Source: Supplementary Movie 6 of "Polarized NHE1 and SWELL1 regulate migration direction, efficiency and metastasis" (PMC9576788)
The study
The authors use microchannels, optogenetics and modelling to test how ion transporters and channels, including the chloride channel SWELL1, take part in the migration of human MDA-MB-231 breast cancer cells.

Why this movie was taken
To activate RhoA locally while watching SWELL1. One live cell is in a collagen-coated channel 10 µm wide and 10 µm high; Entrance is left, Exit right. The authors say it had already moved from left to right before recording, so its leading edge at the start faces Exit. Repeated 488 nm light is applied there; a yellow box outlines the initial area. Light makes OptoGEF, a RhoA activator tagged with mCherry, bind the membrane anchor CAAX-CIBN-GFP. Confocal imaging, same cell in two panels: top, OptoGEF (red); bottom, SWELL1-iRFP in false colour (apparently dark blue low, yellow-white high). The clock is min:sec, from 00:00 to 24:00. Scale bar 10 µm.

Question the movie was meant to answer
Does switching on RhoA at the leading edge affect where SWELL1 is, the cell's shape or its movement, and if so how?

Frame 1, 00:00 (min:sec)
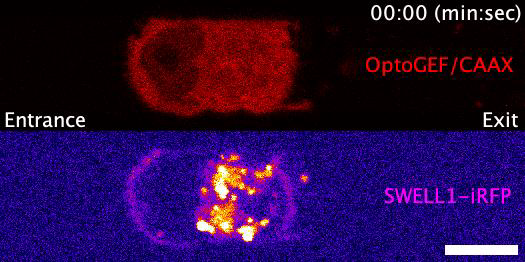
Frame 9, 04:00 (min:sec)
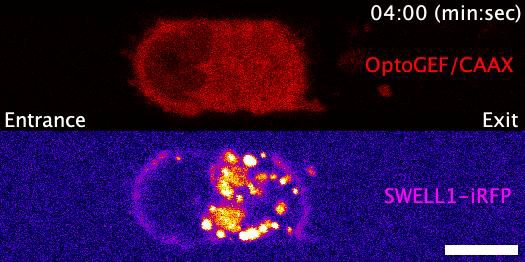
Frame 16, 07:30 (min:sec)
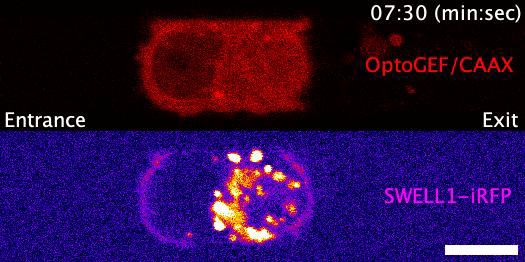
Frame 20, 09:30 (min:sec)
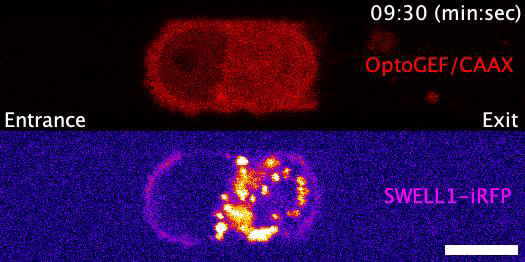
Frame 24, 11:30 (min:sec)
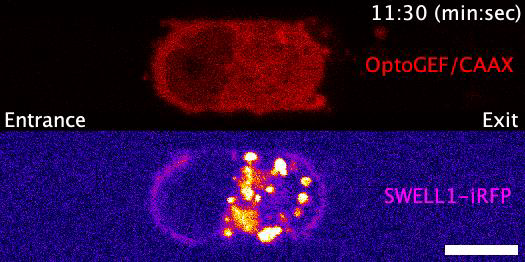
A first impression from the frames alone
A long-lived SWELL1-rich shoulder at the old rear fades when that end becomes the front. Seen: through about 20 min of baseline the Entrance-facing SWELL1 line is uneven. It is brightest at one shoulder next to the wall, and that bright arc travels with the cell. After light it fades, leaving a thin, more even line. Inference: the old rear may hold a stable SWELL1 domain, tied to the cortex or to curvature, that is dismantled as the pole becomes a front. The early asymmetry would then come from losing this rear domain as well as from building a new one. Stretch, tilt or bleaching could also dim it.

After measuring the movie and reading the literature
Old rear loses its channel-rich patch on reversal
In the one cell filmed, a patch rich in the chloride channel SWELL1 sat on one corner of the rear for 20 minutes and then faded within about a minute, as light-triggered RhoA activation at the opposite end made the cell turn round; the cause of the fading is untested.

A cell crawling in a channel is thought to keep SWELL1, a chloride channel that lets the rear shrink, mostly at its back. What becomes of that pool when RhoA is switched on at the front and the cell turns round? This movie shows one cell, with no membrane dye, no unstimulated cell at the same frame rate and no z-stack, so cause and mechanism cannot be tested.

The observation holds. For 20 minutes the Entrance-facing line was brighter at its upper shoulder than at its lower one in 42 of 42 frames, about two-fold, and this arc moved with the cell. After light the shoulder fell 70% and the ratio went from 2.07 to 1.02. Half of the fall was done by 21:00-21:10, while the pole began to advance at 20:30-20:50.

Several measurements narrow the reading. The whole arc dims, the shoulder most. The rear as a whole was not richer than the front before light (Exit/Entrance about 1.0 to 1.17), and the whole Entrance pole, unlike the shoulder, was already dimming. So 'SWELL1-rich shoulder' fits this cell better than 'SWELL1-rich rear'.

Simple artefacts do not account for the fall. It is at least ten times faster per frame than in baseline; whole-cell and diffuse SWELL1 fell 22-26%; OptoGEF in the sector fell 20%; the line did not broaden and the outline was no longer. The Entrance pole fell about 40% by 21:30 while the Exit pole barely changed, and rose later. Smoothing of folds too fine to see cannot be excluded: the red edge is smoother late, though much of that came before light.

In other movies, a non-reversing cell keeps its rear pool (1 of 1), and a reversing OptoSWELL1 cell loses it (1 of 1), though there light captures the channel itself. The shoulder is absent in the one other cell measured, so it is best read as this cell's uneven rear cap.

The paper already shows rear SWELL1 falling as front SWELL1 rises in OptoSWELL1 cells (Figs 2b-d, 5e-g) and says front RhoA re-distributes SWELL1. For the RhoA experiment it plots only the gaining pole (Fig. 4c), and Supplementary Fig. 6 does not add the losing one. What is left is the speed, unevenness and order of loss in one cell. Fig. 4c's average rises early, so loss-first should not be generalised.

My judgement: a true fall in SWELL1 density is about 60% likely. 'Domain', 'cortex-bound', 'curvature-bound' and 'dismantled' are untested. The next step is to measure the old rear in the authors' 23 cells, and to repeat with a membrane dye.

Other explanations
1. Membrane unfolding: fluid pushed to the Entrance pole smooths microfolds and dims any membrane protein. For: fading coincides with bulging; red-edge roughness was 1.3-1.6 px in early baseline and 0.5-0.7 px after 21:30. Against: roughness was already 0.83 before light while the shoulder stayed bright; outline length unchanged. Sub-optical folds untested. About 20% as the main cause.
2. Focus or tilt. For: single plane; nucleus/cytoplasm contrast weakens (0.42 to 0.49-0.52). Against: the line does not broaden, cell width unchanged, OptoGEF in the sector falls only 20%; OptoGEF is mostly cytosolic, so this is a weak control for a membrane. About 12%.
3. Bleaching from faster imaging. For: interval drops from 30 to 10 s; whole-cell SWELL1 declines throughout. Against: loss per frame at least ten-fold above baseline and selective; it slows although imaging continues; the Exit pole brightens meanwhile. About 3% as main cause, perhaps a quarter of the raw fall.
4. A decline already under way before light. For: pole centre and whole Entrance pole fell in baseline. Against: the shoulder itself did not, and the slope changes sharply after light. About 5%; contributes at the pole centre.
5. Sliding of the arc along the wall. For: band stays near x=190-200 px for frames 40-49 while the pole moves left. Against: its offset wandered as much in baseline (17-35 px), and the whole upper rear region, 62 px deep, also lost 55%. Unlikely alone.
6. Display saturation or colour map: excluded for the membrane.

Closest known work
Nearest: PMC9576788 (source, opened). Same cell line, channels and reversal; reports rear SWELL1 loss for light-recruited OptoSWELL1 and 're-distribution' with front RhoA. Left as new: in 1 cell, loss at the far pole when SWELL1 is not itself recruited, about a minute in duration, mostly before Exit-pole gain, and strongest at one shoulder.
PMC8595366 (passages opened): optogenetic reversal of HL60 cells in channels; Cdc42 and myosin II switch poles, motion flips at 27 s and myosin lags. Same: polarity markers redistribute in a channel reversal. Differs: no SWELL1, receptor light at the rear.
PMC6863396 (passages opened): low tension at the rear supports caveolae and RhoA. Differs: caveolin, no reversal seen in passages read.
PMC8517123 (passages opened): LRRC8A binds caveolin-1 outside caveolae, more in hypotonicity; a possible tension link, no migration.
PMC12113259 (abstract only): light-driven RhoA GEF can cause retraction or protrusion.

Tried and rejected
First line scans tied to the red mask edge gave false dips at frames 11-15 and 24; replaced by ridge-following scans. Red-mask area and right edge are wrong in some stimulated frames because of overlay graphics; the first Exit-pole window (19.2 vs 18.7, 'flat') depended on that edge and is withdrawn, replaced by a SWELL1-edge estimator, which shows a later gain; puncta near the Exit edge may add to that gain, though the 25th percentile also rises (196 to 245). First Movie 1/2/5 scans were misplaced and replaced for 1 and 5; in Movie 5 the front-edge measure stuck at x=469, so only rear values are used. Wall-fixed arc: offset too variable to claim. The order 'pole and lower side before shoulder' is too noisy and is dropped. Lower-sector peaks at frames 50-53 are passing puncta, handled with medians.

